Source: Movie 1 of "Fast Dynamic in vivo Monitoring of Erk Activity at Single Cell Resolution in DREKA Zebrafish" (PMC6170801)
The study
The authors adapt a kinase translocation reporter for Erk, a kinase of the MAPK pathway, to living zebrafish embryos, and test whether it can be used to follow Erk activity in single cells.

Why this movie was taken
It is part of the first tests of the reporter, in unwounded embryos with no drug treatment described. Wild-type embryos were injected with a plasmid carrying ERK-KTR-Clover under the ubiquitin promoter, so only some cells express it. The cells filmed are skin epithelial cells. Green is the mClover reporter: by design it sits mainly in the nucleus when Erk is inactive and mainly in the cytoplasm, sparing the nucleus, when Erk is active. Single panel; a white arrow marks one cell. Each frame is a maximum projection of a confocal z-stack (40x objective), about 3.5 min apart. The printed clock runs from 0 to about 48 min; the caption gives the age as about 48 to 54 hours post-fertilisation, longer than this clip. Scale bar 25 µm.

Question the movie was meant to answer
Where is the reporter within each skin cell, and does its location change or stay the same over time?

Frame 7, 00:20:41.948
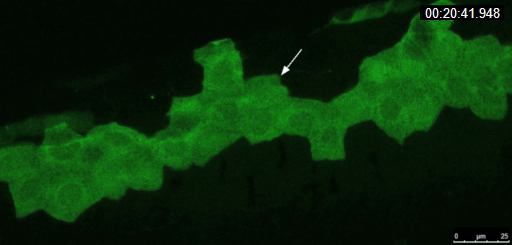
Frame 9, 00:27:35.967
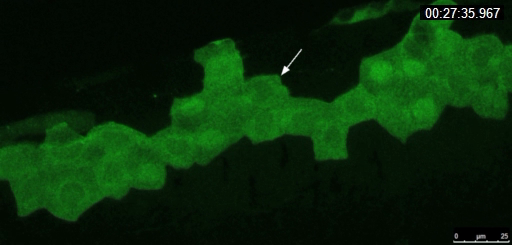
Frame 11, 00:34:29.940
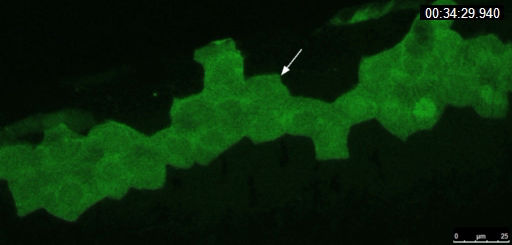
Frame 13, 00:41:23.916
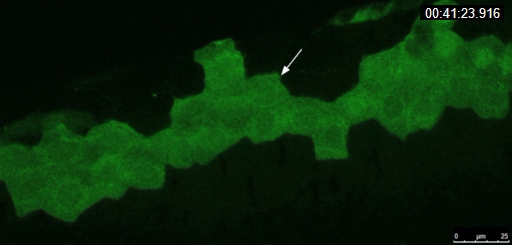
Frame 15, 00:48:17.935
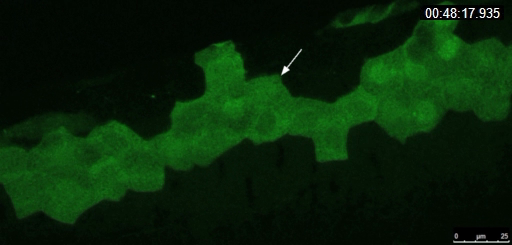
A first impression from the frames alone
Low-Erk episodes pass from neighbour to neighbour around the far group and return to the first cells. The notes call the dips asynchronous with no obvious wave, but the far-group order looks structured. The adjacent pair is brightest near frame 9, the lower cell at frames 10-11, the far-edge cell at frames 11-12, one higher cell at frames 13-14 and the next higher cell at frames 14-15. The pair brightens again at frame 15. Each step goes to a nearby cell, so the sequence roughly circles the patch in about 20 min. I infer a possible relay of reduced Erk activity, for example local loss of a shed ligand or a refractory period after activation. Three observations weaken this: the neck cell is bright from frames 9-13, the lower cell refills together with the pair, and the last higher cell is already broadly brighter before it becomes compact. With about six cells, chance could give this order.

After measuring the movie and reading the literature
Some neighbouring fish skin cells reactivate Erk together
In one movie of unwounded zebrafish embryo skin, 14 of 24 measured cells lost their nuclear reporter abruptly, which reads as Erk switching on within about three and a half minutes, and 6 of the 8 cells that did so in the far group did it in the same frame as their nearest neighbour, but the proposed circular relay of low Erk activity did not pass its tests.

The proposed circular relay of low Erk fails its tests. Taking co-firing cells as five groups, the sequence steps 17-68 um and is no shorter than random (p=0.85), and distance does not predict lag (p=0.58). Once pairs are collapsed, no neighbour order remains (p=0.67).

The bright-nucleus episodes themselves are real and correctly timed: frame 9 in the adjacent pair, 11 in the lower cell, 12 at the far edge, 14-15 in the two higher cells. What is sharp is their end. In 14 of 24 cells the nucleus empties in a single 3.45-minute step after a slower rise; 8 of 24 show no such event. A detector using no hand-placed cells finds 16 large falls and one large rise. Nuclear signal falls in 12 of 12 tabulated events, while cytoplasm is kept in 11 of 12, so reporter is exported. By the reporter's design that is Erk switching on; no inhibitor was used with this movie, so this step is inferred. The paper's wound traces have the same fast-on, slow-off form, and MEK inhibition fills skin nuclei slowly.

Some activations are shared. Of 8 far-group cells that fire, 6 do so with their nearest neighbour, as three pairs; two lag by two frames. The mean lag is shorter than chance (p=0.006; p=0.015 against independent oscillators). Against this, a broader clustering test is not significant within the far group (p=0.10-0.19), only one of three pairs co-fires in the earlier round, and cells were chosen after seeing the movie.

Seven of 24 cells fire twice, 17-21 min apart, in the same order. Five of those rest on weak first falls, the arrow cell shows shorter intervals, and two events per cell do not establish a period. Similar intervals alone would also preserve order, so this does not prove propagation.

In Movie 2, two adjacent non-dividing cells each pulse once, about six frames apart and more slowly: support for pulses, not for simultaneity or recurrence. Movie 8 is unusable as a control, and Movie 4 shows skin only edge-on.

The paper says Movie 1 shows Erk changes within minutes and plots nothing from it. The nearest known work, in mouse epidermis, reports spontaneous neighbour-coordinated ERK activation; human keratinocytes can pulse as often. What remains is a modest zebrafish case from one embryo. The cause of the pairing is untested. Imaging at 30-60 s for hours with nuclear and membrane markers, with and without EGFR or metalloprotease inhibition, would decide.

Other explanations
1) Relay of REDUCED Erk around the patch (first reader), about 5%. For: peak order is as described. Against: the sharp event is reactivation; path p=0.85, distance-lag p=0.58.
2) Independent oscillators or pulses with similar intervals, about 25%. For: similar intervals alone make the order repeat; far-group Knox p=0.10-0.19; only 1 of 3 pairs co-fires in the earlier round. Against: neighbour lag p=0.015 for this null, on three post hoc pairs. Sister cells of a clone inheriting phase is not excluded.
3) Left-to-right sweep of the whole patch, about 8%. For: firing time correlates with x (r=0.88 and 0.77, p=0.008 and 0.004). Against: post hoc; M1 and M2 in the middle do not fire; neck fires late; far group alone r=0.57, p=0.14.
4) Binucleate or shared cytoplasm, about 5%. Against: N2 fired at f7 without L; pair spacing 12-15 um lies within the 12-21 um range of all nuclei. No membrane marker, so not excluded for A1/A2 and U2/FR.
5) Focus, drift, bleaching or mitosis, under 3%. Against: at f11 A1 and A2 fall while L rises; drift 3 px or less; cytoplasm kept in 11 of 12; no divisions seen by eye.

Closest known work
NEAREST: PMC4337632 (opened in passages), Hiratsuka 2015: spontaneous ERK activation bursts spreading between cells in unwounded mouse epidermis, about 50 um radius, 1.5 um/min, mean activation 47 min, EGFR-dependent. Same: unwounded living epidermis, neighbour-coordinated activation. Left as new: zebrafish embryo skin, same-frame firing of pairs, two firings 17-21 min apart in 7 of 24 cells; no radial spread was shown here.
PMC7395546 (opened in passages): human keratinocyte pulses, stochastic, mean interval 1.52 h, not oscillatory, but up to about 4.5 pulses per hour, so 17-21 min intervals are within its range.
PMC6387119 (opened in passages), review: spontaneous pulses in NRK-52E cells passed to adjacent cells by ADAM-cleaved ligands, 8-20 per day.
PMC9499537 (opened in passages): apoptosis-induced ERK waves in colon monolayers.
PMC7615346 (opened in passages): zebrafish blastula Erk oscillation from mitotic erasure; warns that this KTR also responds to Cdk1.
PMC8548211 (abstract only): EGFR ligands and ERK waves in culture.
No hit described repeated neighbour-shared Erk pulses in unwounded zebrafish embryo skin; the search covered open titles and abstracts only.

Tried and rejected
Circular relay: rejected (path p=0.85, distance-lag p=0.58). Collapsed five-cell version: neighbour lag p=0.67, plane p=0.80, so only the same-frame pairs carry the spatial signal. Plane fit in the far group: R2 0.32, p=0.35. Far-group Knox: p=0.10-0.19. Whole-patch sweep: nominally significant but post hoc. Repeated order as proof of propagation: rejected, since equal-interval independent cells give it too. Movie 8 as MEK-inhibited control: unusable. Unsupervised detection at 0.10: noise (71 falls, 101 rises). Could not be run: longer recording to establish a period, inhibitor with the same movie, membrane or nuclear marker.

